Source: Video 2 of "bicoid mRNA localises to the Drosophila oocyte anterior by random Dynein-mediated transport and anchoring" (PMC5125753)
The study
The authors use live imaging, photobleaching, photo-conversion and super-resolution microscopy to study how bicoid (bcd) mRNA comes to be at the anterior of the Drosophila oocyte during oogenesis.

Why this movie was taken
It tests the effect of a microtubule-depolymerising drug on bcd mRNA particles in living stage 9 oocytes. The RNA is a transgenic bcd 3'UTR carrying MS2 stem-loops, bound by the MS2 coat protein fused to GFP (bcd*GFP; shown in greyscale, bright spots are RNA particles). Left panel: mock-treated control. Right panel: Colcemid, 400 µg/ml; according to the methods, drugs were added for 20 min before imaging. The panels show different oocytes. Coloured tracks are overlaid by the authors to mark particles they scored as fast moving. High-magnification wide-field imaging, 0.18 s per frame, printed clock 0.0 to 8.8 s. Scale bars 5 µm. The frames carry no label for the oocyte margin or orientation.

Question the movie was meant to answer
How do bcd mRNA particles behave over a few seconds, and does this differ when microtubules are depolymerised?

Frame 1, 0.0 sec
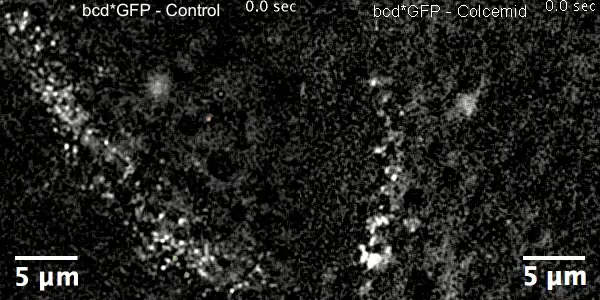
Bicoid mRNA is made in the nurse cells, enters the oocyte through ring canals and collects at its anterior, where it later provides the Bicoid protein that patterns the embryo's head and thorax. From other work, the RNA is packaged with proteins into particles, and dynein can carry these toward microtubule minus ends, many of which lie along the anterior and lateral cortex at stage 9. Each spot here is MS2 coat protein-GFP gathered on the stem-loops of the bcd 3'UTR, so it reports RNA position, not translation. Colcemid blocks tubulin polymerisation; if fast runs need microtubules, they should disappear, leaving particles anchored, diffusing or drifting with the cytoplasm.

At the start, both oocytes already hold most of their detectable RNA in a band, probably along the anterior cortex, though the margin is unmarked. The control band contains many separate particles, with sparser ones nearby; a particle the authors scored as fast lies several micrometres away, presumably in the cytoplasm. After at least 20 minutes in Colcemid, RNA still forms a narrower line of fewer, partly clumped foci, so a brief treatment has not dispersed it all. These are different oocytes, so clumping or abundance cannot be pinned on the drug, and one frame cannot reveal motion.

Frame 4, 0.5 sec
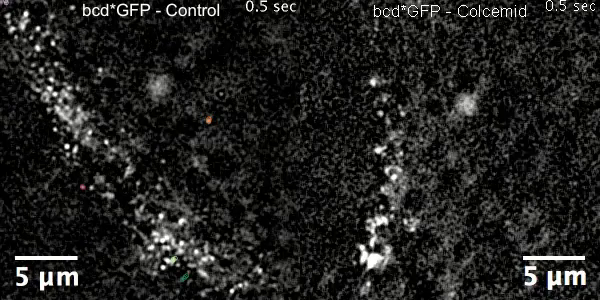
In the control oocyte a small minority of bcd particles begin short displacements while most of the RNA in the band keeps its place. The clearest new track, at the edge of the band, covers roughly half a micrometre in a few frames, on the order of 1 µm/s. That is within the range known for dynein or kinesin transport, but too brief to separate a directed run from a diffusive jump. The particle far from the band has shifted only about 0.2 µm, and others have just been picked up. The tracked particles lie on both sides of the band, so without a marked margin I cannot say which are heading toward the cortex.

In Colcemid, the foci hold the same arrangement, including the partial ring around one spot, and none is scored as fast. The stationary RNA in both oocytes is probably held, or too crowded to diffuse far, over this time. Half a second without a run is weak evidence for a drug effect.

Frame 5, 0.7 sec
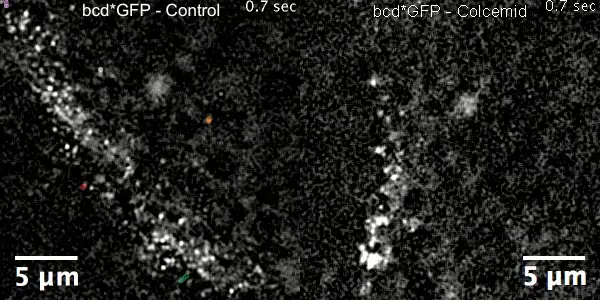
The control band of bcd RNA stays put over this single 0.18 s step, with its brightest particles keeping their positions relative to one another, as expected if most of this RNA is held or confined. The marked particles also gain little ground: the one outside the band shifts by only about 0.1 µm, and the longest track barely extends. At roughly 1 µm/s a run would add nearly 0.2 µm per frame, so these particles may have paused, but steps this small are close to localisation error. One track inside the band has ended while signal remains at that spot, so the particle may have stopped, left focus or been lost among its neighbours.

In Colcemid the line of foci persists, still without a scored fast particle. The partial ring I described is still recognisable, with only its brightness flickering, so the RNA there forms a stable arrangement over this time.

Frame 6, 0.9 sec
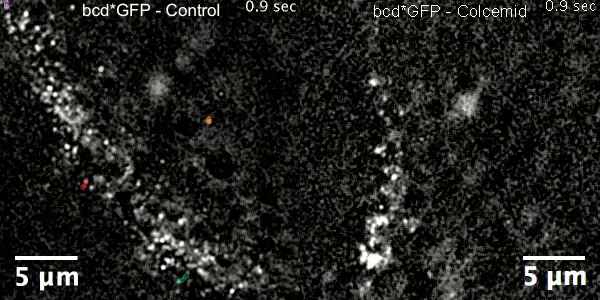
Control bcd particles keep moving individually rather than as a stream. On one flank of the band, a particle advances roughly 0.3 µm toward the RNA-rich zone in a single 0.18 s step. That is about 1.5 µm/s, fast enough for a motor, though one step could still be a diffusive jump. On the same flank, the longest track lengthens slightly at the end facing away from the band. If both are motor-driven, this would fit microtubules of mixed polarity or opposing motors better than uniform flow, which should carry neighbours together.

Across the band, the authors have begun tracking another particle that was already visible at nearly the same place, so any run there has barely started. The distant particle remains nearly still, consistent with a pause.

In Colcemid, the foci, including a small group beside the main line, keep their arrangement and none is scored as fast. The RNA there appears held or confined, but under a second cannot establish that runs are lost.

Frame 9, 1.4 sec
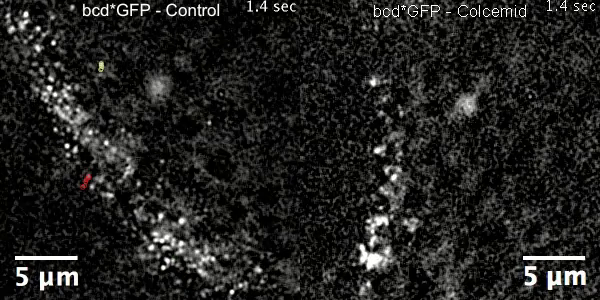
Fast motion in the control oocyte is brief and unsynchronised, as expected if bcd particles engage motors only intermittently. The particle beside the band continues toward the RNA-rich zone, gaining about 0.5 µm, mostly before the last step. Its average of roughly 1 µm/s continues its earlier fast step on the same heading, and that persistence fits a run better than one random jump. Across the band, another particle moves about 0.3 µm obliquely away, still too little to exclude diffusion.

Three tracks have ended. The distant particle remains visible where its track stopped, supporting a pause after its earlier movement. The particle that had moved away from the band has also stopped: a spot now sits at the end of its track, where none was clear before it arrived, and it has kept that place for about half a second.

In Colcemid, the RNA foci and their side group, including the partial ring, keep their arrangement, again without a scored run. This stability suggests holding or confinement, but the control band is also mostly stationary, so it is not evidence of a drug effect.

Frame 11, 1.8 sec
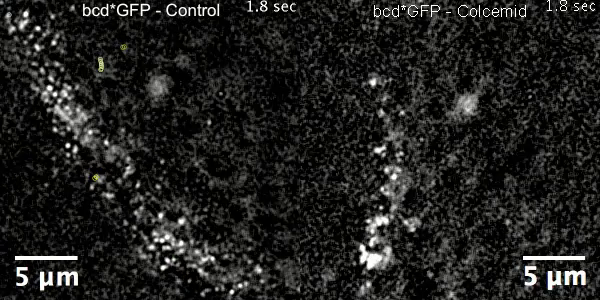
In the control oocyte, one bcd particle stops at the edge of the band while another keeps moving, which supports particles engaging transport independently of each other. The particle that was approaching the RNA-rich band gains almost nothing in the next step, and its track then ends. A spot remains where it stopped, at a place that was empty before the run, so it has halted there rather than left focus. Whether it is anchored or only paused cannot be told yet. A second particle, about half a micrometre closer to the band, was already being tracked before that track ended, so it is a neighbour and not the same particle resuming.

On the other side, the particle moving obliquely away gains roughly another 0.3 µm in 0.36 s, about 0.8 µm/s along much the same line. That persistence makes a motor-driven run likelier than before, and it shows that fast motion does not always lead toward the band. Another particle farther out is newly tracked but has barely moved.

The Colcemid oocyte's foci, partial ring and side group keep their arrangement, still with no scored run. With so few runs even in the control, the contrast remains suggestive.

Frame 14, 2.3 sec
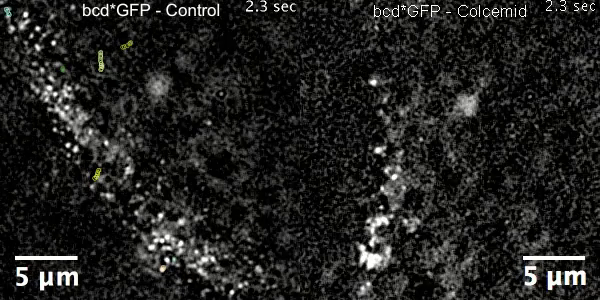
Three bcd particles in the control oocyte now move persistently at about the same speed, the best evidence so far for motor-driven runs. The particle already heading obliquely away from the RNA band adds roughly 0.5 µm in 0.54 s. Its faint outer neighbour, nearly still before, also moves about 0.5 µm away, slowing in the last step. Across the band, the particle that had just begun its track advances a similar distance toward the RNA-rich zone. All average near 1 µm/s.

The two outward movers lie only 2-2.5 µm apart, yet their headings differ by about 60°, which argues against a single local current carrying both. The band also stays put, ruling out whole-oocyte drift, and stage 9 flow measured in other oocytes averages about 14 nm/s (PMC4580948), far slower than these particles. Newly marked particles in or beside the band have barely moved.

In Colcemid, foci and side group remain in place, without a scored run. That contrast fits loss of microtubule-based transport, but the sample is still small.

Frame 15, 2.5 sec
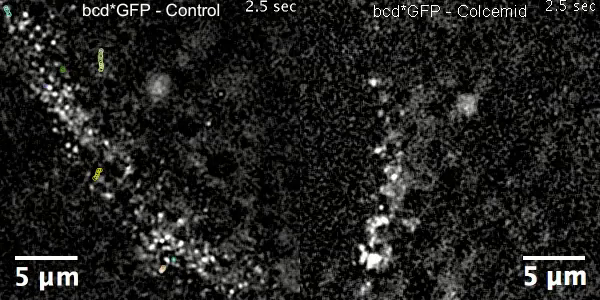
The three control bcd particles that were moving at similar speeds now fall out of step, as expected if each is driven by its own motors rather than carried by a shared current. The particle heading obliquely away from the RNA band adds roughly 0.15 µm in this 0.18 s step, close to its earlier pace of about 0.8 µm/s. The one across the band barely advances, so it may have paused, though one step is near localisation error. The outer neighbour, which had already slowed, is no longer tracked, but a weak spot remains where it was last marked, at a place that was empty before its run. It has probably stopped there, although one faint frame cannot show whether it is still attached to a microtubule.

A new track opens within the band but has no measurable run yet, and the surrounding RNA stays in place.

In Colcemid, the main foci and side group persist without a scored run; changes in the cytoplasm beside them look like noise. This adds little to the comparison.

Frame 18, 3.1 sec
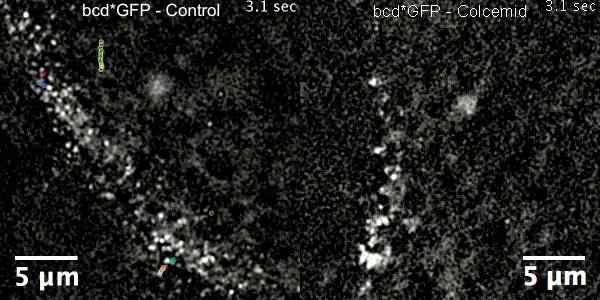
One control bcd particle is now making a long, sustained run, the clearest sign here of motor transport. The particle heading obliquely away from the RNA band adds about 0.6 µm in 0.54 s, and its track now spans roughly 2 µm along a nearly straight line. Free diffusion would rarely keep one heading so long. Across the band, the particle I suspected of pausing advances about 0.3 µm more toward the RNA-rich zone before its track ends at the band's edge, by capture or loss of focus. Farther along that flank, another inches about 0.3 µm away from the band. Opposed headings fit mixed microtubule polarity or opposing motors, but the second move is too short to exclude diffusion. New tracks in the band and the distant cytoplasm have barely begun.

In Colcemid, the foci hold position. A faint isolated spot in the cytoplasm, present at this place since the start, flickers brighter without shifting, so a lone particle there is neither running nor diffusing far; no fast run is scored.

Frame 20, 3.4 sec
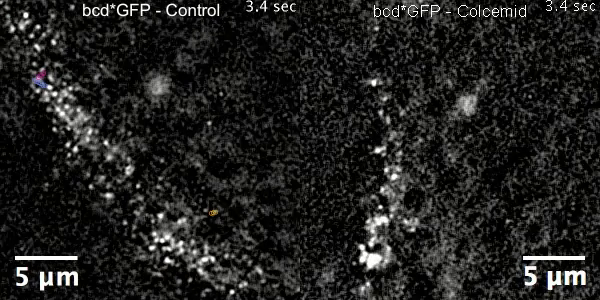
The long run in the control oocyte can no longer be followed, so it gives no evidence about where that bcd particle was delivered. Its track of about 2 µm ends in the cytoplasm, where at most a weak signal remains. The particle may have moved out of focus or dimmed below detection, so this does not show release from a microtubule. Two tracks at the far flank of the band also end.

Inside the band, two neighbouring particles now shift 0.3-0.4 µm in 0.36 s on converging headings while the surrounding RNA stays put. The pace, about 1 µm/s, fits motors, and the differing headings argue against a shared current. In such a crowded region, though, confusing one spot with another could mimic short jumps. The distant particle moves only about 0.2 µm, away from the band.

In Colcemid, the foci and side group hold position without a scored run. The isolated cytoplasmic spot flickers but stays in place, as expected of a particle that is held or confined.

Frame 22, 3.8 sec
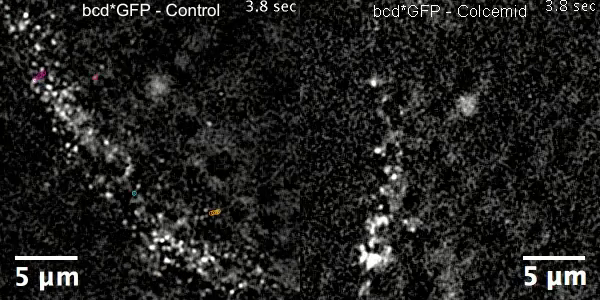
Inside the control RNA band, one bcd particle keeps moving across the band for another 0.3-0.4 µm in 0.36 s, still near 1 µm/s, while the RNA around it holds its place. This makes a short motor-driven run likelier than the earlier shift alone did. However, its track now reaches the spot where its converging neighbour was being followed, and the neighbour's track has ended, so an identity swap between crowded spots remains possible.

The particle in the cytoplasm adds about 0.2 µm, again away from the band. Its steps are small but share a heading, averaging roughly 0.6 µm/s, which fits slow or interrupted transport better than jitter. Two newly marked particles, one in the cytoplasm and one in a sparse part of the band, have hardly moved.

In Colcemid, the main foci, partial ring and side group keep their arrangement and none is scored as fast. That remains consistent with runs needing microtubules, and again shows that RNA already in the line stays there after brief treatment.

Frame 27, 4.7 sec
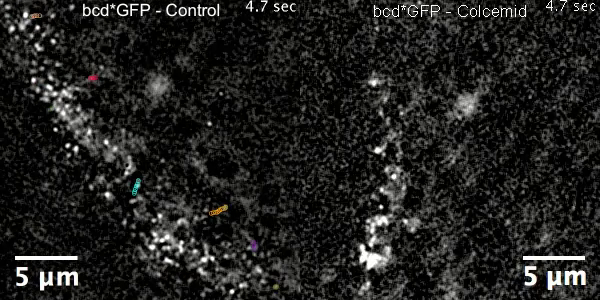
A control bcd particle in the sparse part of the RNA band now makes a sustained run. It had just been marked at the last time point and then travels about 1 µm in 0.9 s on a nearly straight course that crosses the band obliquely, with most of that distance after the first few steps. This speed and straightness fit a motor, so some usable microtubules probably cross the band here.

The particle in the nearby cytoplasm keeps its outward heading for about 0.6-0.7 µm more. That strengthens slow or interrupted transport over jitter. Two particles on opposite flanks each shift roughly 0.3-0.5 µm toward the RNA-rich zone, and one of these tracks then ends at the band's edge. The particle that was crossing inside the band has stopped: its track has ended, and a bright spot has held the end position for about half a second where there was none before.

In Colcemid, the main line and side group keep their arrangement, again with no scored run. The contrast now rests on several control runs, though still on one oocyte each.

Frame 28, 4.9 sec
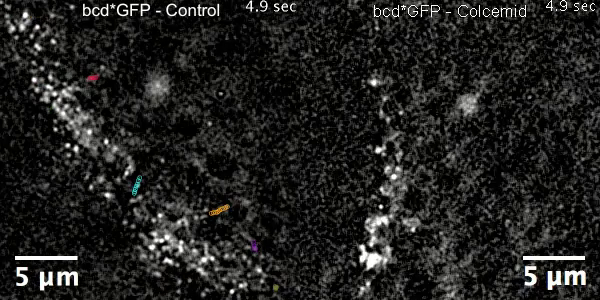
The control particle running through the sparse part of the RNA band keeps going, adding about 0.2 µm in this 0.18 s step. That is near 1 µm/s on an almost unchanged heading, so its track now covers roughly 1.2 µm, as expected if the same motors stay engaged. It is heading toward the flank where the other cytoplasmic particle is moving.

That cytoplasmic particle also advances, by about 0.1-0.15 µm away from the band, continuing its slower outward movement. The other marked particles shift too little to interpret, and one track at the far end of the band has ended without showing its particle's fate.

In Colcemid, the main foci stay put and no run is scored. Brightness shifts between spots in the side group, but this looks like flicker or focus change rather than transport.

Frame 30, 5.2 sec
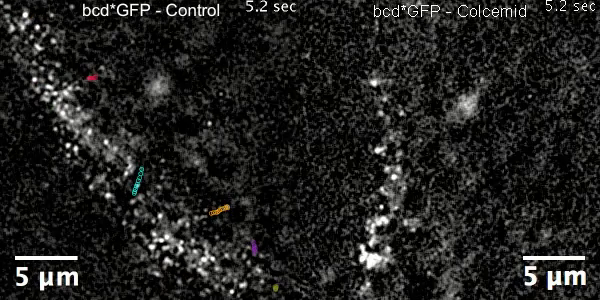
In the control oocyte, the bcd particle crossing the sparse part of the RNA band speeds up without turning, as expected of one still being driven along a microtubule. It adds about 0.3 µm and then nearly 0.4 µm in successive 0.18 s steps, or 1.8 µm/s, taking its nearly straight track to about 2 µm. The higher speed could reflect changed motor engagement or less drag; two steps cannot tell. It is now at the band's edge, heading outward, so transport is not simply delivering RNA to the band.

The outward-moving cytoplasmic particle gains almost nothing, probably a pause, while another on the same flank moves about 0.3 µm, apparently toward the RNA-rich zone. This asynchrony again argues against a shared current.

In Colcemid, the line and side group stay in place with no scored run. A diffuse cytoplasmic patch changes shape, but it is too broad to read as one particle moving.

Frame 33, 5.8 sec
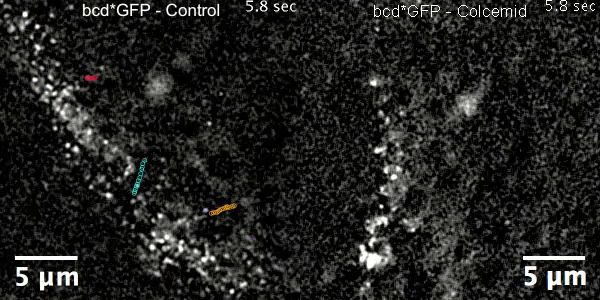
Two control bcd particles now make long runs away from the RNA band at the same time, which fits motors drawing RNA along separate microtubules. The one that crossed the band's sparse part slows for one step, then recovers to roughly 1.5 µm/s on the same heading. It adds about 0.7 µm in 0.54 s, and its nearly straight track, close to 3 µm, is the longest so far. The cytoplasmic particle I thought was pausing moves again, about 0.2 µm per step or roughly 1 µm/s, so interrupted transport fits it better than uniformly slow transport.

Their headings differ by some 60°, although the particles are several micrometres apart, so a local current is not fully excluded. Outward runs alone cannot reveal whether dynein or kinesin acts, because microtubule polarity is unseen. Two other tracks end without showing a fate.

In Colcemid, the line, partial ring and side group hold position, with only flicker and no scored run.

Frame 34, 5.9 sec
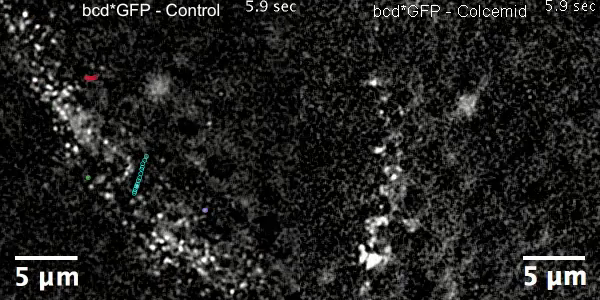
One control bcd particle stays on its run while the other comes to a stop, as expected if each has its own motors. The particle that left the sparse part of the RNA band adds roughly 0.35 µm in this 0.18 s step, about 2 µm/s, on an unchanged heading. Its track now spans just over 3 µm. That pace is brisk but plausible for a motor in living cells, and one step could overstate it.

The other outward run ends in the cytoplasm after about 2 µm. A faint spot stands at its last position, where there was none before it arrived, so the particle has probably halted there, though whether it has left its microtubule cannot be seen. Near where that run began, another marked particle has hardly moved, which argues against a steady local current there. On the opposite flank, a track opens on the particle that ran toward the band and halted at about 1.6 s. It has kept nearly the same place for over four seconds, so its halt was a long pause or tethering.

In Colcemid, the line and side group hold position with no scored run; only their brightness flickers.

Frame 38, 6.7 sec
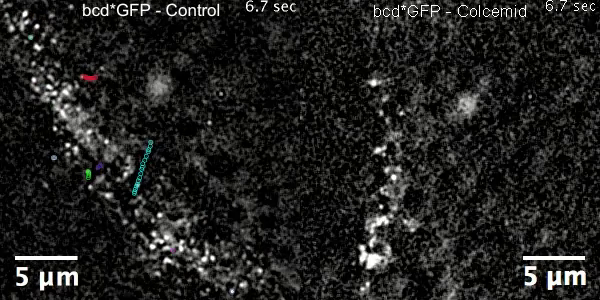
In the control oocyte, one bcd particle sustains an exceptionally long run away from the RNA band, best explained by motors moving it along a microtubule. It adds about 1.1-1.2 µm in 0.72 s, roughly 1.6 µm/s, and slows only for one step before recovering. Its track now spans just over 4 µm in nearly 3 s with almost no turn, which free diffusion would hardly produce. The brief slowing could be a motor slip or an obstacle.

On the opposite flank, the particle that had halted for some four seconds moves again, about 0.4 µm toward the band. Its earlier stop was therefore reversible, as expected of a cargo that pauses between motor-driven episodes. Another particle across the band creeps about 0.2 µm inward, which could be interrupted transport or confined diffusion. The particle near where the other outward run began stays nearly still until its track ends. Several new tracks in and beside the band are too short to interpret.

In Colcemid, foci and side group keep their places with no scored run; the brightest clump alters shape without travelling, probably flicker or focus.

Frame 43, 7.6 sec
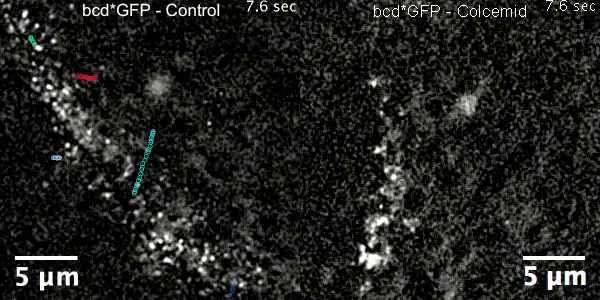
The control oocyte now has bcd particles travelling toward and away from the RNA band at once on the same flank, as expected if motors work on microtubules of mixed polarity or can drive particles either way. The outward-running particle adds about 0.9 µm in 0.9 s, slowing to roughly 1 µm/s and gaining least in the last step. Its nearly straight track now exceeds 5 µm. Several micrometres away, another advances about 0.7 µm toward the RNA-rich zone; after its earlier small gains, this makes interrupted transport likelier than confined diffusion.

Across the band, the particle that resumed after its long halt adds about 0.5 µm more before its track ends. It has covered roughly 1 µm toward the band in about 1.4 s, and its old site is now empty, so this is a second run of the same particle. Inside the band, a particle nearly still at first shifts about 0.6 µm along it over the last 0.5 s, a probable run onset, though crowding could confuse identities. Another track inside the band ends with no visible fate.

In Colcemid, the line, partial ring and side group stay in place with no scored run. That increasingly supports loss of fast transport, still from one oocyte each.

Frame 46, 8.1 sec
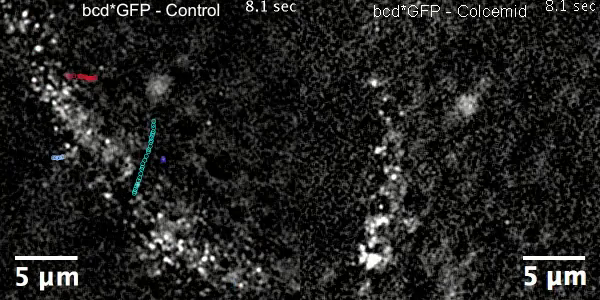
In the control oocyte, transport of bcd particles keeps starting and stopping independently in each particle. The outward-running one recovers from the slowing I noted, adding about 0.8-0.9 µm in 0.54 s (roughly 1.5 µm/s). It bends gently, and its track now spans nearly 6 µm, as expected if motors stay engaged along a curving microtubule. On the same flank, the inward mover gains about 0.5-0.6 µm and nears the RNA band, with no sign yet of capture. Inside the band, the shift I called a probable run onset does not continue: the track barely lengthens, then ends, with a bright spot still close by, so a short jump or identity swap is as likely.

In Colcemid, the isolated cytoplasmic spot that has flickered in one place since the start is sharp again and has shifted no more than about 0.1 µm. Being outside the crowded line, it is useful, if single, evidence that an isolated particle neither runs nor diffuses far; the line also stays put.

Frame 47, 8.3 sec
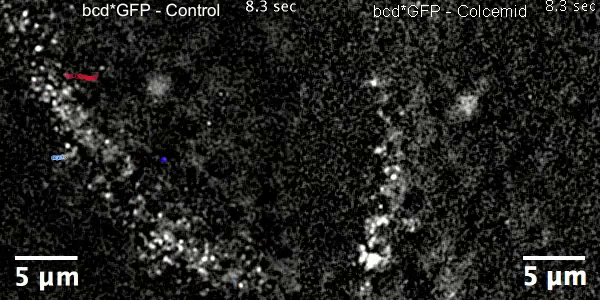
The longest bcd run in the control oocyte can no longer be followed, and its end reveals no destination. I see no distinct spot where the track last stood, so the particle probably left focus or dimmed, and neither anchoring nor release from a microtubule can be inferred. Its final tally is about 6 µm in roughly 4.3 s, averaging 1.4 µm/s with only a gentle bend, the strongest evidence here for processive motor transport.

On the same flank, the inward mover hardly advances in this step and is now beside the RNA-rich zone. It has covered about 2.3 µm in some 4.5 s on a nearly straight line, the longest approach to the band so far and a slower, more interrupted one than the outward run. The other two marked particles barely move. Farther out in the cytoplasm, the isolated particle that was tracked at the start is still sharp and has not moved since it stopped.

In Colcemid, the line of foci holds position without a scored run, and the isolated cytoplasmic spot flickers in place.

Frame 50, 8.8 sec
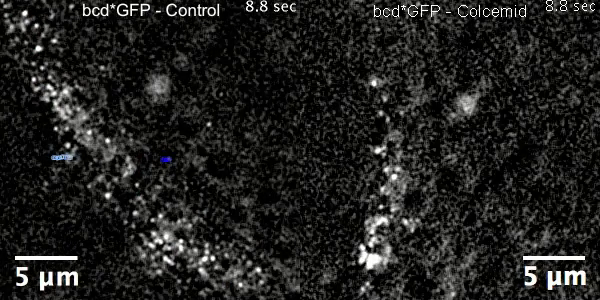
In the control oocyte, bcd particles are still being driven in both directions as the movie ends. The one on the far flank that had only crept now advances about 0.5-0.6 µm toward the RNA band in 0.54 s, unevenly, which fits interrupted transport. Across the band another shifts about 0.3-0.4 µm outward, still too little to exclude diffusion. The earlier inward mover's track ends beside the band without showing capture.

The isolated particle farther out in the control cytoplasm still keeps its place, as does the isolated spot in Colcemid. Single particles can therefore stay put with microtubules intact, so a still particle is not in itself a sign of the drug; the absence of runs is.

In Colcemid, the line, partial ring and side group hold position, and no fast run was scored in 8.8 s. Together this supports fast bcd transport needing microtubules, while RNA already in the line persists through brief treatment. With one oocyte each, it cannot show what holds that RNA or whether the control runs bring net delivery.

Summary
Bicoid RNA made in the nurse cells enters the oocyte and collects anteriorly, where it later supplies Bicoid protein. Motors can carry its particles along microtubules, and separate mechanisms may hold them.

In the control, most RNA kept its place in a band, probably near the anterior cortex, from 0.0 to 8.8 s; about 90% of the brighter untracked foci ended within 0.25 µm of where they began. A minority moved in brief, unsynchronised episodes at about 1 µm/s. One ran about 2 µm away from the band by 3.1 s. Another left the band's sparse part soon after 3.8 s and covered about 6 µm by 8.1 s, averaging 1.4 µm/s on a gently bending path. Others moved toward the band, one by about 2.3 µm between 3.8 and 8.3 s. Separate headings, starts and stops fit individual motor-driven runs better than a shared current. Several runs, up to about 2 µm long, ended with the particle standing still where its track stopped; the two clearest outward runs ended with the particle lost from view.

After Colcemid, a line of RNA foci and an isolated cytoplasmic spot stayed in place throughout, and no fast run was scored.

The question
The movie answers this partly. Control particles are mostly stationary, with occasional fast, directed runs toward or away from the RNA band. In Colcemid the foci hold position in every frame and no run was found, although particles fainter than most control runners could be missed. This supports fast transport needing microtubules, as found for oskar RNA particles, whose fast movements colcemid almost abolished (PMC2585615). RNA already in place does not disperse quickly without fast transport. In a companion movie of the study, Colcemid erases microtubule texture in the nurse cells within about 25 min while the anterior RNA remains for 60 min.

The limits are one oocyte per condition, fewer detectable cytoplasmic particles in Colcemid, author-selected tracks and no microtubule image in these oocytes. Nine seconds cannot show whether the runs localise RNA.

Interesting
1. One particle apparently runs twice. It moves about 1 µm toward the band by 1.6 s, halts for some four seconds at its edge, then moves about 1 µm further from 5.9 to 7.4 s, leaving its old site empty. The halt is therefore reversible: the motors may switch off while the particle stays tethered, or it may wait for another microtubule. I am fairly confident it is one particle, because its spot is visible throughout the halt. Tracking RNA with labelled microtubules or dynein would separate these.

2. The longest run leaves the RNA-rich zone. bcd particles may be recycled, or may move both ways on mixed-polarity microtubules. The outward direction is clear; the motor is unknown. Imaging with EB1 comets, and reducing dynein or kinesin-1, would test this.

3. Particles move on both flanks of the band. The flank with brighter haze is probably oocyte cytoplasm, so the darker one could be nurse cell cytoplasm, or the section could cut a band lying within the oocyte. This is uncertain because no margin is marked. A membrane marker, with photo-conversion of RNA on one flank, would show whether RNA crosses into the band.

